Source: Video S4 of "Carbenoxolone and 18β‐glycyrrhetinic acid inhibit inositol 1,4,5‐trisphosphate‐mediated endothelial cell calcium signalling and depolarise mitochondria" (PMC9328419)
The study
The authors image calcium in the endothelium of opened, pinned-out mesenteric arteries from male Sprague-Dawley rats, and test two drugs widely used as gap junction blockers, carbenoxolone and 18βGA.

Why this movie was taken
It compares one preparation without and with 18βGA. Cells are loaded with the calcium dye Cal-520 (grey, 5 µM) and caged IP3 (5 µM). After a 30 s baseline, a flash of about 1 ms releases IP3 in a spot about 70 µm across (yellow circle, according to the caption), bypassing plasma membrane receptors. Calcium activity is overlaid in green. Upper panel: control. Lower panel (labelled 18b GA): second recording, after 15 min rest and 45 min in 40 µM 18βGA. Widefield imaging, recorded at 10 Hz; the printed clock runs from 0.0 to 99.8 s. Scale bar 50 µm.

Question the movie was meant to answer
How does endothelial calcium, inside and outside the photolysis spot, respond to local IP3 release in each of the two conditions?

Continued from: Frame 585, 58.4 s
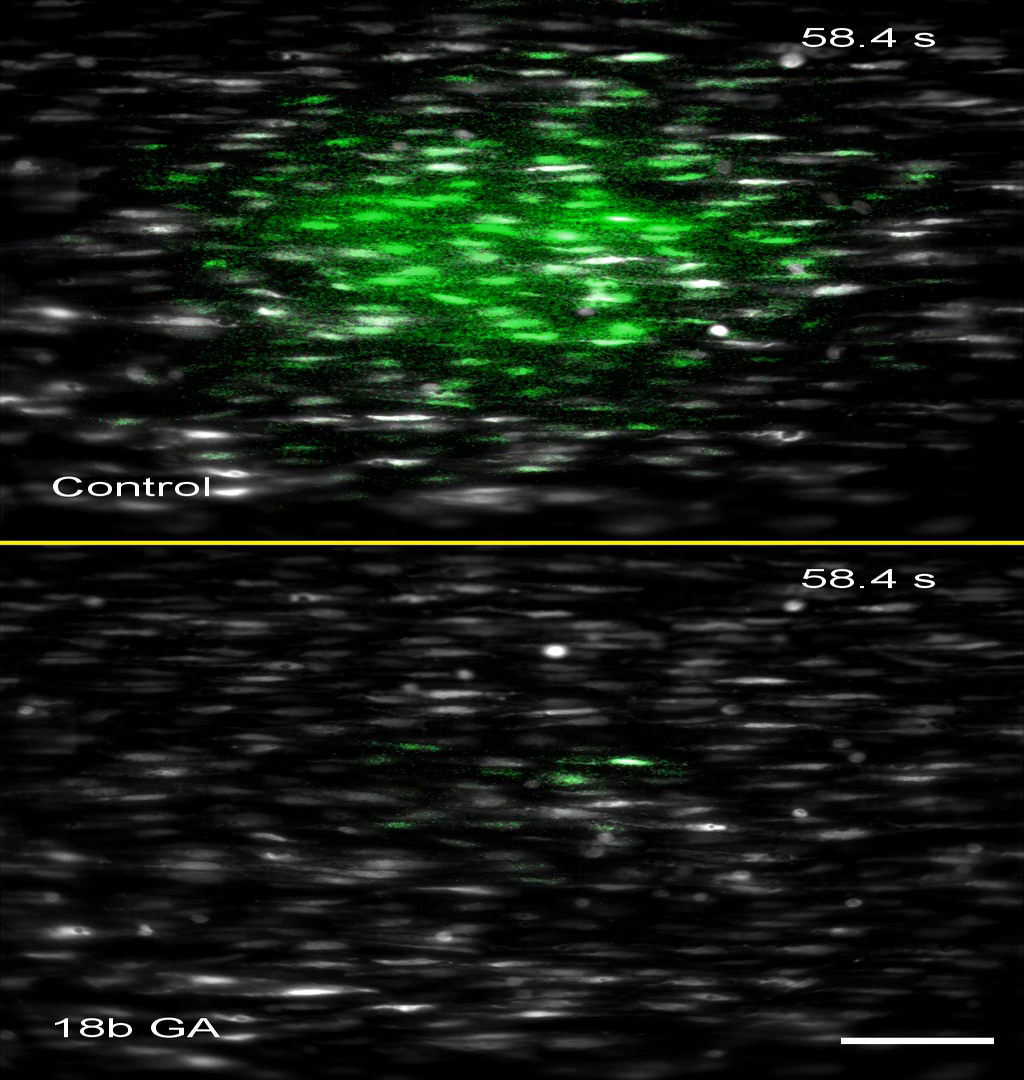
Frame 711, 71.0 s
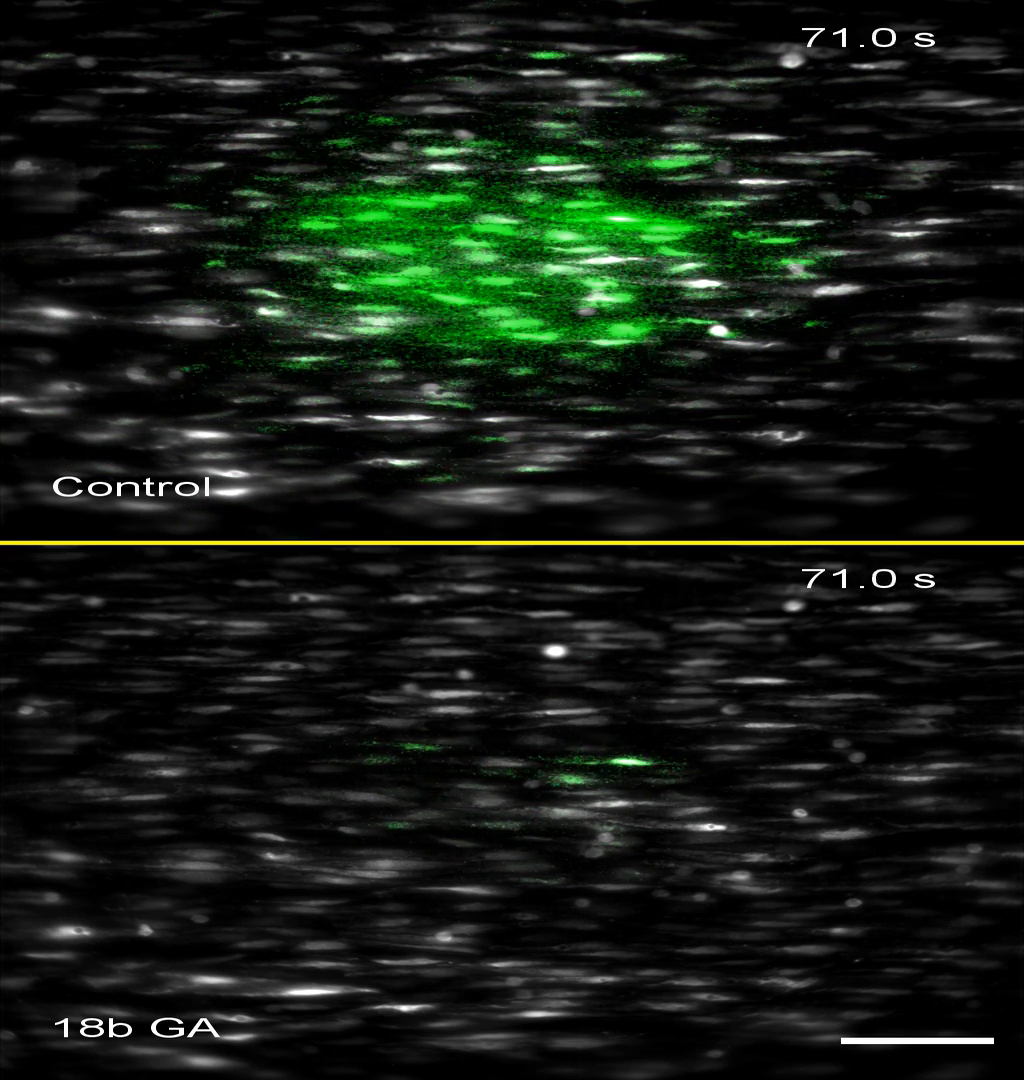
The control response is shrinking back to the photolysis spot and its immediate surroundings, as pumps clear calcium from the periphery. Over these 12.6 s both ends and the lower rows thin further. In the spot the fall stops: the overlay reaches its lowest point near 62–64 s and by 71.0 s is back at its level of 58.4 s. Cells likely to have received the most IP3 thus hold calcium longest. A single dose of IP3 being broken down should let calcium keep falling, so calcium entry or renewed IP3 production may now be balancing clearance. Slower clearance in cells stressed by the flash is another option, although flashes without caged IP3 evoked no detectable calcium response in similar arteries (PMC6341391).

Brief release continues at the margin. One lower cell strengthens around 65–67 s then weakens, another farther out peaks near 69 s and is fading by 71.0 s, and an upper-flank cell that had fired and gone quiet pulses again near 67 s. These scattered pulses start no new wave, so release there stays local.

In 18βGA, the remaining cells inside the spot mostly fade, while those at or just beyond its upper edge barely change. Few cells sustain a response, and it goes no farther.

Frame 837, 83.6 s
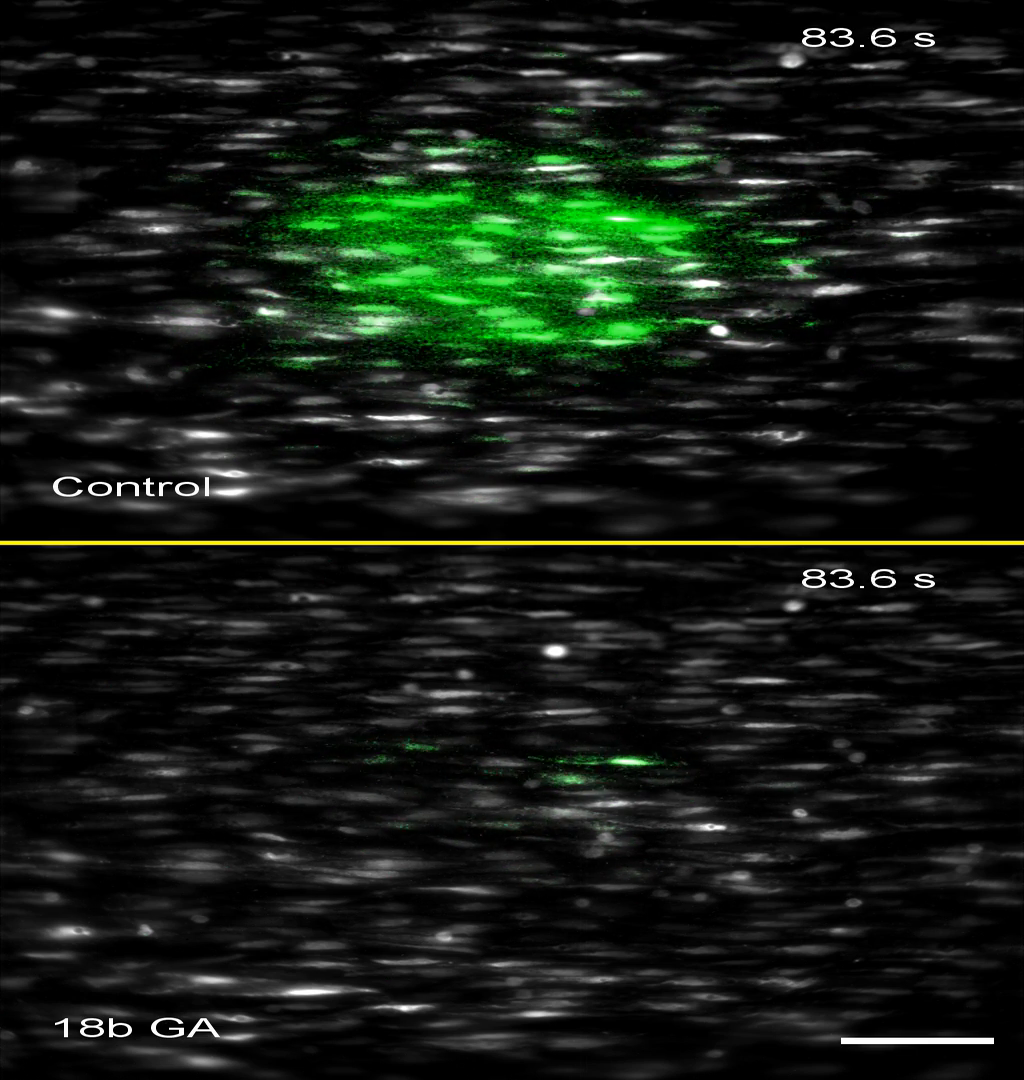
Calcium in the photolysed control cells is rising again. About 54 s after the flash the overlay in the spot is some 12% stronger than at 71.0 s, while the surrounding response contracts further as pumps clear it. This second, slow phase has no fresh flash behind it and is confined to the spot and its near edge, so the cells there must be gaining calcium faster than they clear it. Entry through channels opened by emptied stores, or renewed IP3 production, are plausible; impaired clearance after the flash is another possibility. The movie does not separate them.

Marginal firing is now sparse. Two cells active on the far upper flank at 71.0 s have gone quiet or nearly so, and the lower rows keep only faint activity. One cell above the patch becomes active near 83 s without recruiting its neighbours, again pointing to isolated release.

In 18βGA, the same few cells hold their weak activity without spreading farther: one lies inside the spot and the rest at or just beyond its upper edge. The cells inside show no second rise, so the late phase of the control is missing along with most of the first.

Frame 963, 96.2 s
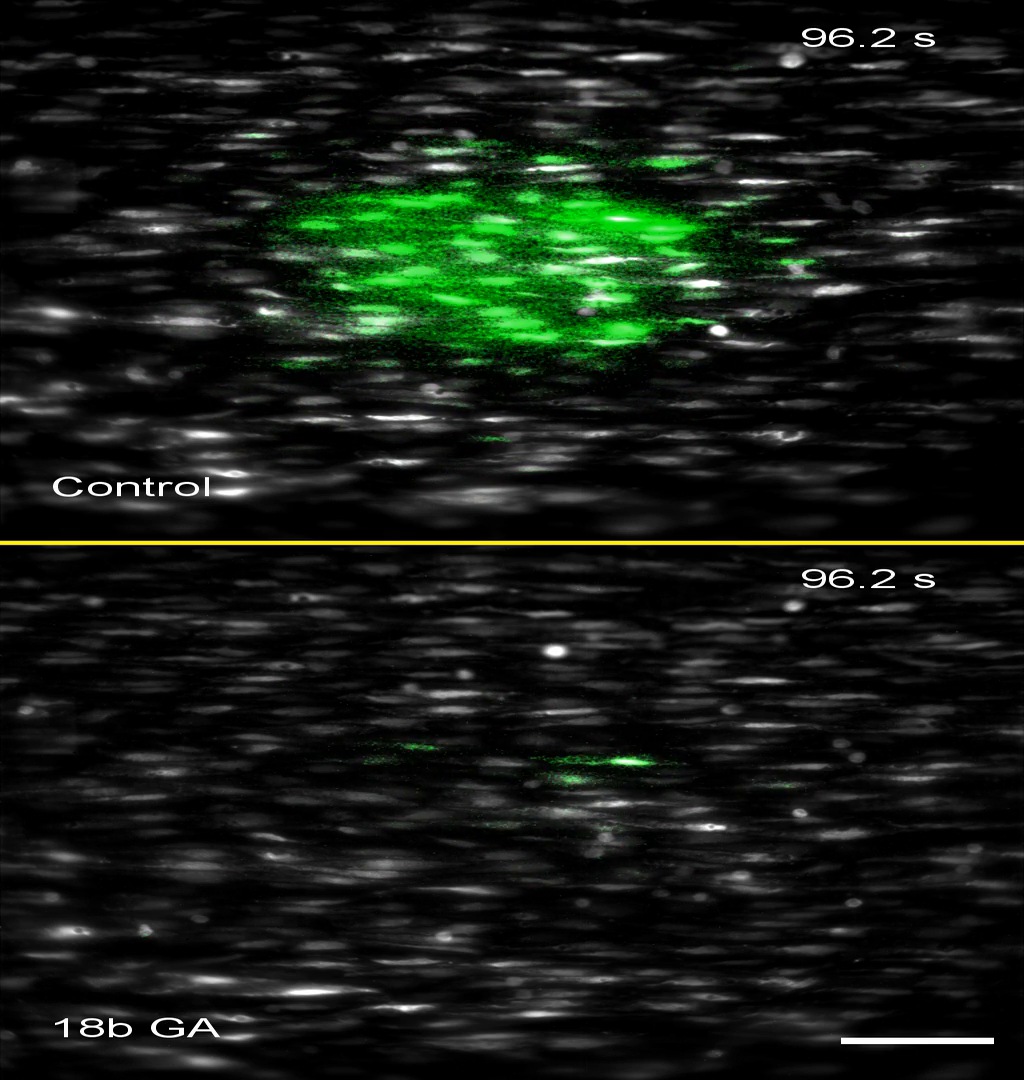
The photolysed control cells keep their regained calcium: 66 s after the flash their overlay is slightly stronger than at 83.6 s, though the second rise is slowing, while the surrounding response thins further. Release and entry therefore now slightly exceed or roughly balance clearance in these cells. Continued calcium entry or renewed IP3 production could maintain this, as could flash damage that slows clearance.

At the margin, the cell above the patch that was active at 83.6 s is nearly quiet by 85.6 s, while another on the upper flank beyond the patch becomes active by 96.2 s. Their neighbours do not follow, so isolated release continues without a wave.

In 18βGA, one cell inside the spot and a few at or just beyond its upper edge stay weakly active as the faintest lower ones fade; stray flecks elsewhere are too faint to count as spread. The clearest difference thus remains weak release at the source. Impaired IP3-evoked release could explain it, but so could lower caged IP3 or dye in this second run, and gap junction block remains untested.

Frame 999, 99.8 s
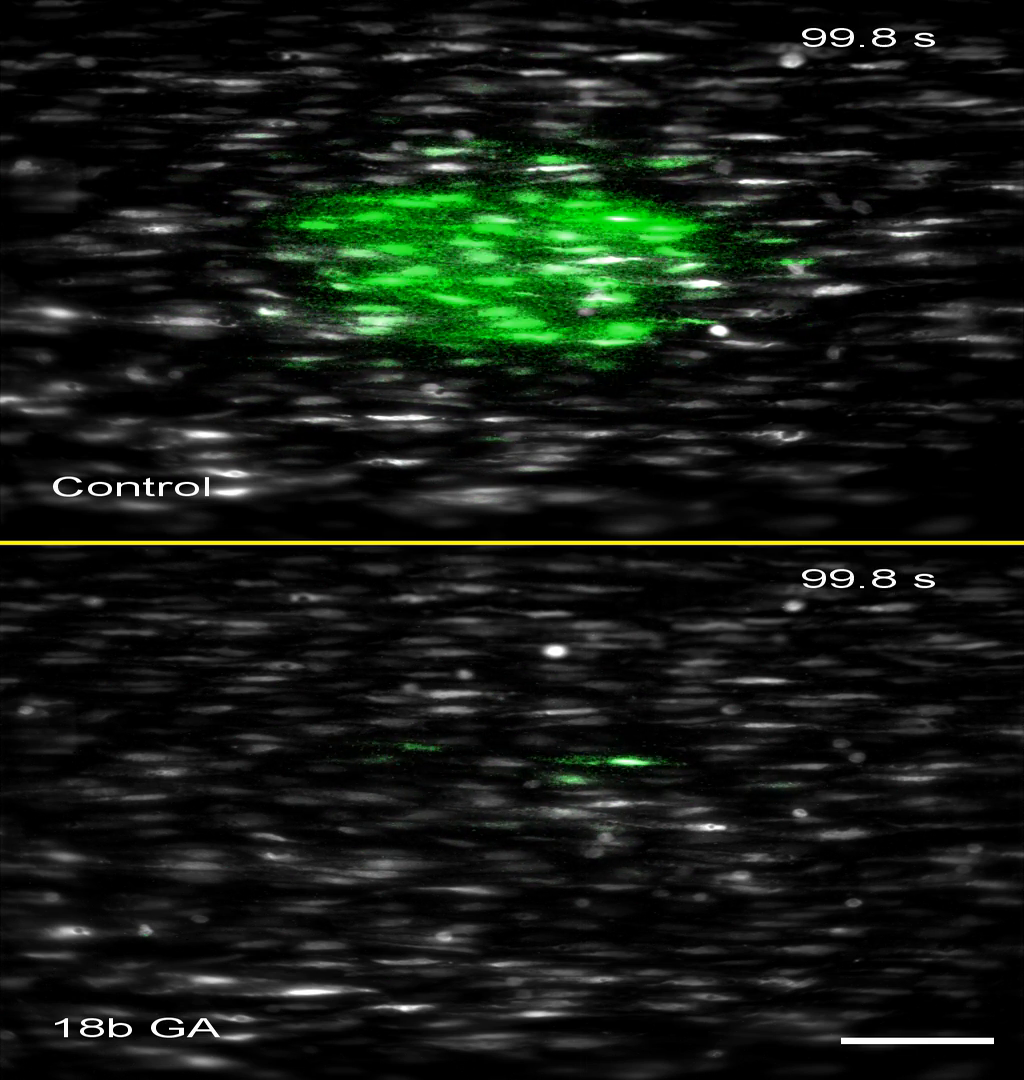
The photolysed control cells end the recording still highly active, almost 70 s after a flash of about 1 ms. Their overlay edges up over these last 3.6 s and is about a quarter above its low near 63 s, having regained roughly a third of the fall from its early peak; the movie ends before showing whether the cells recover. On the upper flank, one isolated cell active at 96.2 s goes quiet, another nearer the patch strengthens, and a cell that has fired several times pulses weakly again near 98 s; no wave follows.

In 18βGA, one cell inside the spot and about three at or just beyond its upper edge stay weakly active. Across the whole run, control cells released calcium promptly and activity reached well beyond the spot, whereas 18βGA cells released little and late, never more than about 15 µm past its edge. Since uncaged IP3 bypasses membrane receptors, the drug probably impairs a step at or beyond the IP3 receptor, or store filling. Rundown alone is unlikely: in the study's companion recording, a second flash 30 min later without drug matched the first in the spot. Lack of spread here cannot be taken as evidence of blocked gap junctions.

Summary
Endothelial cells hold calcium low until IP3 opens their stores; released calcium recruits more receptors, and pumps then clear it. No activity was overlaid in either sheet before the flash, although the grey cells are a still image and cannot report rest. In control, cells across the spot were active by 30.4 s and cells outside by 30.6 s. The front moved at about 85 µm/s at first, slowed within a second, and recruited cells until about 38 s, to a mean radius near 120 µm. Many cells outside the spot then dipped and fired again, some repeatedly, before clearing. The spot itself declined from 31.4 s to a low near 63 s, then rose again by about a quarter by 99.8 s.

In 18βGA, faint release appeared only at about 31.0 s and never covered a tenth of the spot. Cells inside mostly faded; those that joined at or just beyond the upper edge after about 34.2 s persisted to 99.8 s, beside one cell inside.

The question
The movie answers the descriptive question clearly, the cause only partly. Control cells responded promptly inside the spot and activity extended far outside it (30.4, 30.6, 31.0, 34.2 s). In 18βGA, the response inside was sparse, weak and late (31.0, 34.2 s) and reached at most about 15 µm past the edge (40.8, 99.8 s). The source response was therefore reduced, which gap junction block alone does not readily explain. Rundown is unlikely, because in the companion recording a second flash without drug matched the first in the spot; but that was another preparation with a shorter wait, so lost caged IP3 or dye is not excluded here. Impaired IP3-receptor release and depleted stores are plausible; so is mitochondrial depolarisation, which suppresses IP3-dependent release in this endothelium (PMC6891240). Junctional coupling was not effectively tested, and later work finds that junctions contribute little to this wave, each cell instead making new IP3 (PMC12243451).

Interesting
First, the late rise in the photolysed control cells (63 to 99.8 s) occupies an area like that active at 30.6–30.8 s, and similar rises occur in every drug-free run of the two companion caged-IP3 recordings. Entry after store emptying or renewed IP3 production could drive it. Flash injury is less likely, since flashes without caged IP3 evoked no detectable response in similar arteries (PMC6341391). The rise is clear, its cause uncertain. Removing bath calcium after the flash would help.

Second, cells outside the spot pulsed repeatedly (one end cell near 42 and 55 s), while cells inside did not. A lower IP3 level there could set up pulsing; I am confident of the pattern, not the cause. A graded flash would test it.

Third, a distant lower group became active while rows nearer the front were quiet (32.2–34.2 s). This could reflect sensitive cells or spontaneous release. I am fairly confident of the gap, not of the cause. Repeated flashes would show whether these cells respond consistently.

Fourth, the 18βGA cells that persist are mainly late ones at the spot's upper edge. Incomplete block or a drug-related calcium rise is possible. The signal is faint. Drug recordings without a flash, plus direct store-calcium measurement, would test this.

